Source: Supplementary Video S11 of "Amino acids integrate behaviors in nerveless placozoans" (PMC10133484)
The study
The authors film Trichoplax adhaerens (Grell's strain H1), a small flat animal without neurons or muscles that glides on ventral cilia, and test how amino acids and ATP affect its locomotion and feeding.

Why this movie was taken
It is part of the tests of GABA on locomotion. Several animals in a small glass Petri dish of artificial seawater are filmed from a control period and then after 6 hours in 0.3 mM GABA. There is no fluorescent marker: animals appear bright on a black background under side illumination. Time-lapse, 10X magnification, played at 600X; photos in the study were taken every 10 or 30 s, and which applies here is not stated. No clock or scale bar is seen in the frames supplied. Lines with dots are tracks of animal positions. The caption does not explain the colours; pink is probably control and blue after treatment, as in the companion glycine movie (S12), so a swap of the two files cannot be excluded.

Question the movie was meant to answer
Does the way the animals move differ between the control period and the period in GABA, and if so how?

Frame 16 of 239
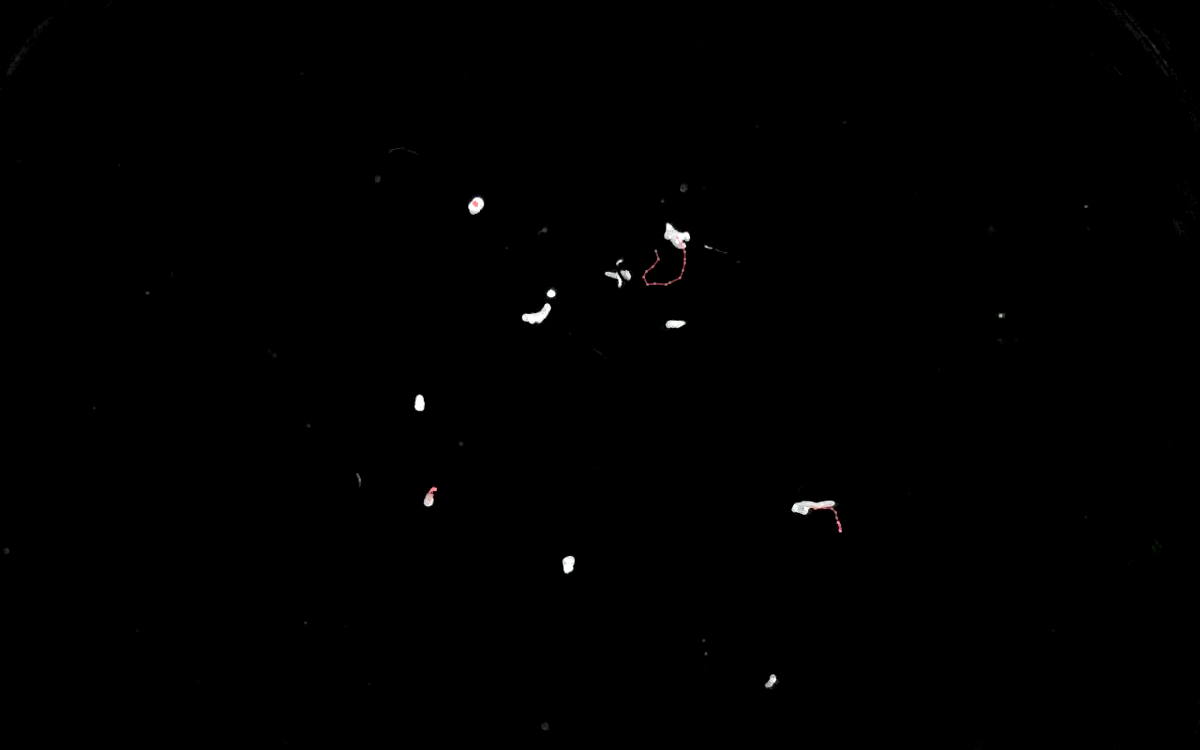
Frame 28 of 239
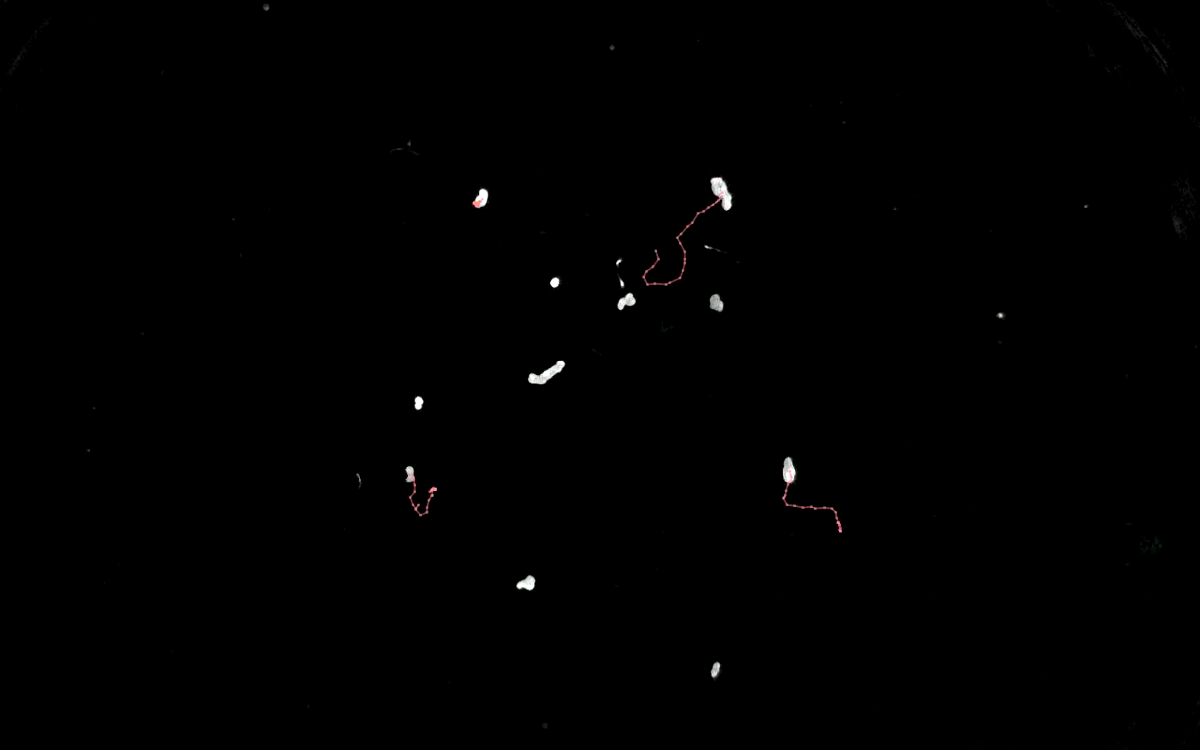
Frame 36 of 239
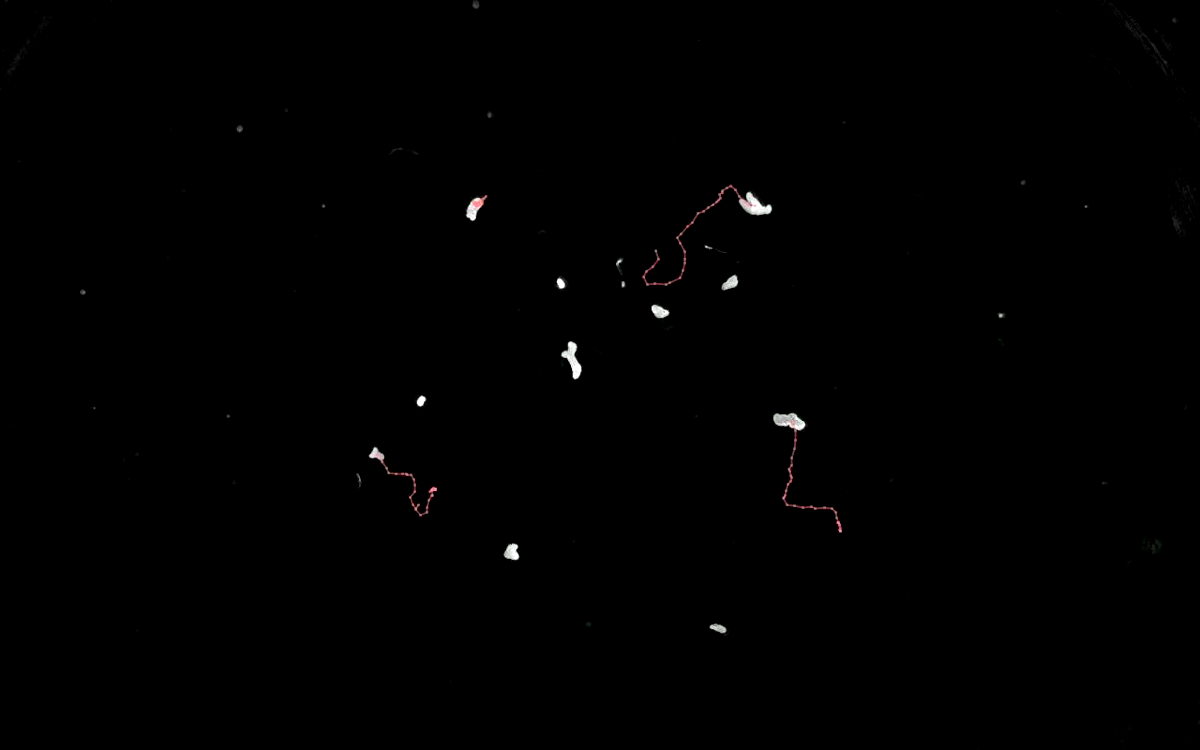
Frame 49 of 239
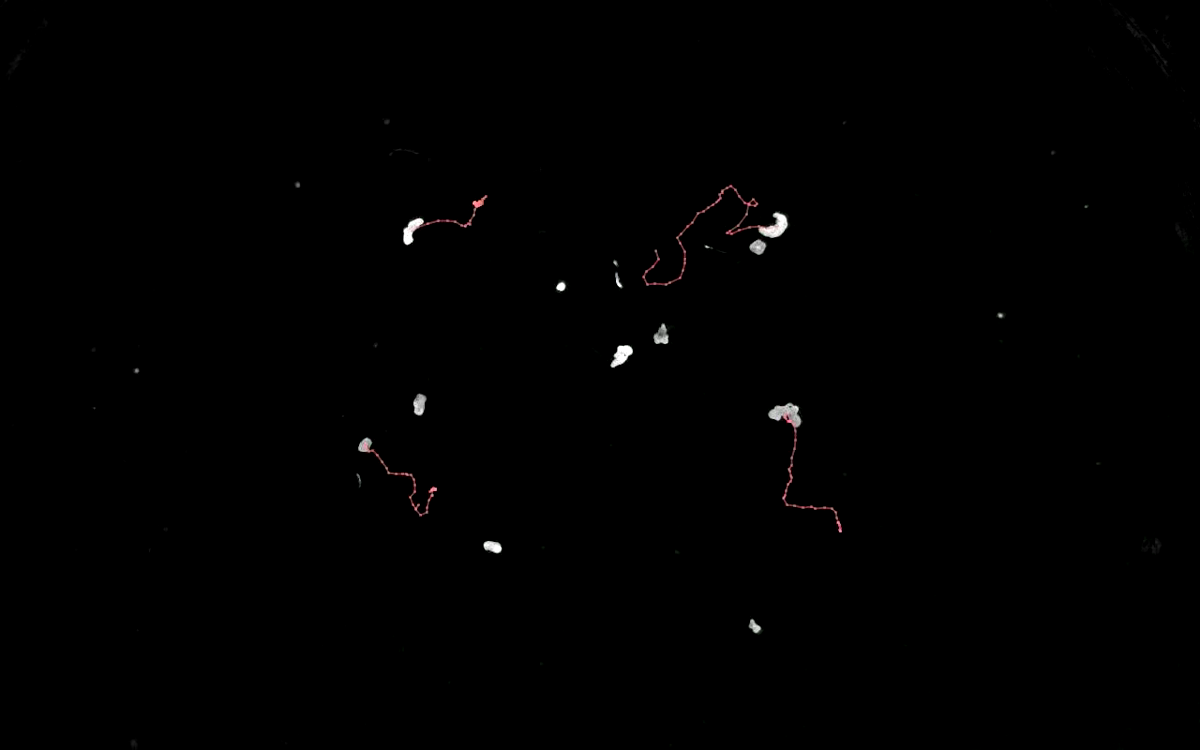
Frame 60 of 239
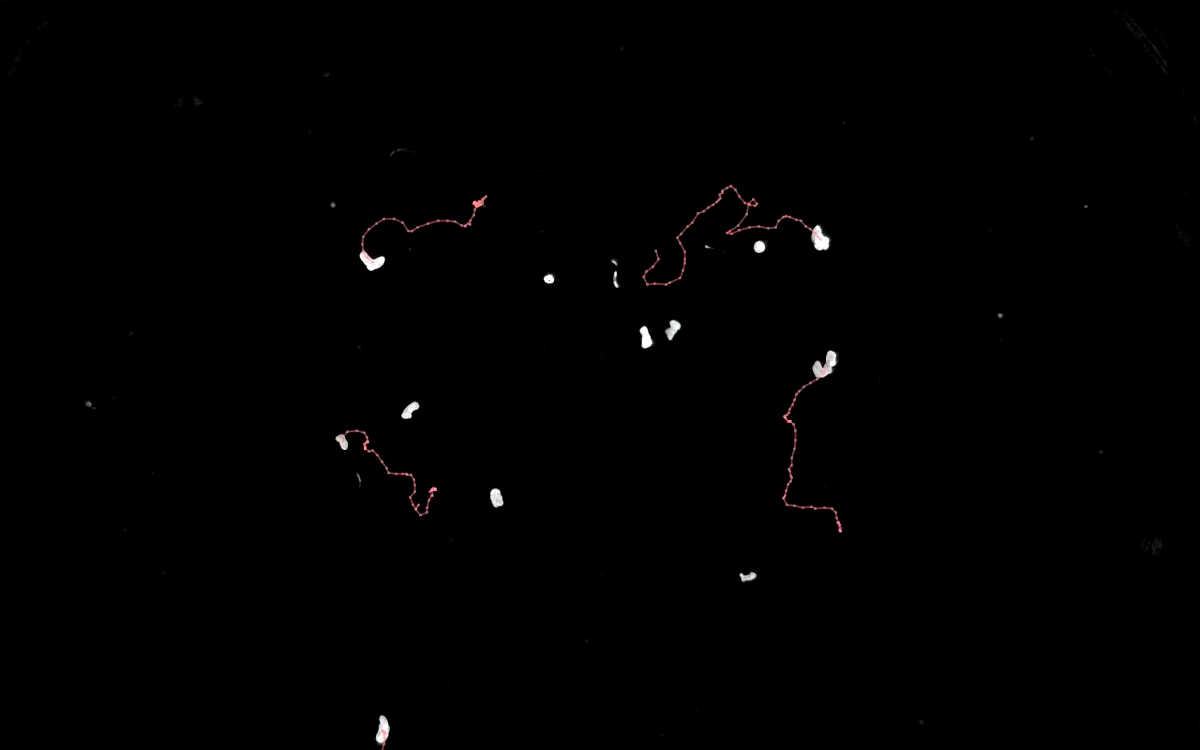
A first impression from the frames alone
Broad hooks turn mostly the same way: possible chiral bias in ciliary steering, in control and in GABA. Frames: the large sweeping turns are mostly counterclockwise as displayed. In control these are the first hook of the large upper animal, the upper-left curl (frames 49-72) and the first part of the lower-left hook (frames 73-92). In GABA they are the left-of-centre hook (127-143), the centre-right arc (137-175), the lower central departure (200-213), the upper-right arch (200-226) and the final arch of the formerly C-shaped animal (218-239). Counterexamples exist: the clockwise bend of the large animal at its first peak, the narrow U of the lower-left animal near frame 28 and the later bend inside its own hook, and the left-then-up bend of the right-hand animal. Inference: the animal has no fixed head or left-right axis, so a shared turning sense would need a chiral property of its cells, such as ciliary beat or basal-body orientation relative to the direction of travel. The turns were picked by eye after the fact and animals are few, so chance is a real alternative.

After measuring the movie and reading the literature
One dish of Trichoplax turned mostly left
In one dish of untreated Trichoplax, 21 of 23 tracks of these nerveless animals curved counterclockwise overall, but the GABA movie shows only a weak lean, just 4 of 6 movies share the sign, and whether the cause lies in the animals or in the dish is untested.

Trichoplax has no head, left or right, and glides on cilia. The first reader saw that the broad hooks in the GABA movie mostly curve one way and asked whether the animal is handed.

What would prove it is missing: many independent dishes, and a reversal of sign when animals glide on the opposite surface. Between movies the result is uneven. Only 4 of 6 lean counterclockwise as displayed, and one does so clearly.

In the GABA movie itself the claim is half right. Five of the named hooks are there, but so are large clockwise turns that were not listed. At steps of 0.7 body the count is 24 to 12; at one body it is 10 to 10. Alone this is a hint.

S4, which did not suggest the idea, is different. Untreated animals made 14 counterclockwise and 2 clockwise sustained turns in its first half and 24 and 8 in the second, labelled 12 hours later. For turns of at least 180 degrees the count is 19 to 1, and 21 of 23 tracks are net counterclockwise, or 18 of 23 with a stricter reversal limit. The image did not rotate. In the first half 6 of 11 bodies rotated clearly counterclockwise and none clearly clockwise.

Elsewhere it fades. Glycine animals lean the same way at short scales only. S1 and S5 show nothing, with few moving tracks, and the one useful track in S3 is clockwise, as is the late part of the paper's Figure 2C. Pooled, 54 of 76 tracks are counterclockwise; without S4 it is 33 of 53 (p=0.098). Some tracks are fragments or repeats of the same individual, so these p-values are optimistic.

Seen, then: a turning bias in one dish, twice. Untested: its cause. Animals in a dish share water, light and tilt. They did not circulate around the dish in one sense, and the light came from all sides, but flow was not measured. A ciliary or basal-body origin is a guess. GABA is not needed for it. Body rotation in high magnesium had no common sign in six animals.

The source paper reports speed, straightness and frequency of turns without sign. The nearest paper I opened treats rotation as a magnitude; another describes an ever-rotating body frame. Neither gave a handedness in the passages found, nor did searches. What is left as new is the sign of turning.

The next step is simple: sign the authors' existing tracks dish by dish, then film animals gliding upside down.

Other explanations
1. Dish-level cause (local flow, light, tilt, surface). FOR: the movies disagree and S4 is one recording series. AGAINST: tangential motion about the dish centre had mixed signs in both S4 halves (7 of 10 and 8 of 15 tracks positive), closed loops occur across the dish, Methods describe light from all sides, and the sign persists although the dish view changed. Flow and light were not measured. About 0.4; as likely as intrinsic chirality.

2. Chance plus selection by eye. For S11 alone not excluded (10:10 at one-body steps; unlisted CW turns): about 0.4 there. For S4 (19:1 turns of at least 180 degrees), which did not suggest the idea, under 0.05. S4 was one of five movies examined.

3. Persistent individual state or reuse of own mucus trail. This inflates counts within a track but should give mixed signs between tracks; 8 of 8 first-half S4 tracks agree. Whether the S4 halves share individuals is unknown. About 0.1.

4. Tracking artefact, swaps, overlay marks, camera rotation. S11 marker blobs removed and handovers merged; S4 has no overlay and was registered. Fragmented tracks affect the count but not the sign. Under 0.05.

5. GABA or glycine as cause. Untreated S4 shows the larger bias, so not needed; a modulating effect is untested.

6. Mirrored footage. It would change the true handedness, not the bias. Captions are added later, so absolute sense is unproven; mixed mirroring between movies could even explain S3.

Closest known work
Nearest: PMC10089153 (opened at passages). Collective order in Trichoplax, including rotating states. Same: collective rotation as a locomotory state. Differs: the order parameters shown are magnitudes, discarding sign, and no handedness was found in those passages. What is left as new: the sign of turning, counted track by track.

PMC10498350 (opened at passages). Trichoplax thermotaxis; an 'ever-rotating' body frame, ciliary flocking, vortex insertion and ejection. Same: rotation coupled to gliding. Differs: no CW/CCW bias in the passages found.

PMC10133484 (source, opened): unsigned straightness and turning only.

PMC12387757 (not opened; abstract): clockwise nuclear rotation in isolated epithelial cells. Same kind of idea; differs in system and mechanism (actomyosin).

PMC4558020, PMC5612019, PMC6737977, PMC5771587 (not opened; abstracts): Trichoplax gliding, feeding, gravity; no turning sense in the abstracts shown. Ueda 1999 and the ciliary-flocking work cited by PMC10498350 were not available to me and could contain it.

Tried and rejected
- GABA as the cause: untreated S4 shows more bias.
- In-place rotation in high Mg as a chirality test: six animals, mixed signs (-726 and +778 degrees the strongest), no bias.
- In-place rotation in S1: no drift in 9 objects; some are reflections, so weak.
- Dish swirl: mixed signs.
- A power simulation was run, but its output was cut off, so nothing is claimed about power in the null movies.
- Phase correlation on S11 control was invalid, dominated by overlay and moving animals; fixed debris keeps its place there.
- Small fast debris tracks in S1 were dropped. S4 was decoded at every second frame.
- Several scales, lags and reversal limits were tried without correction; the S4 sign holds at all, S11 and S12 do not.

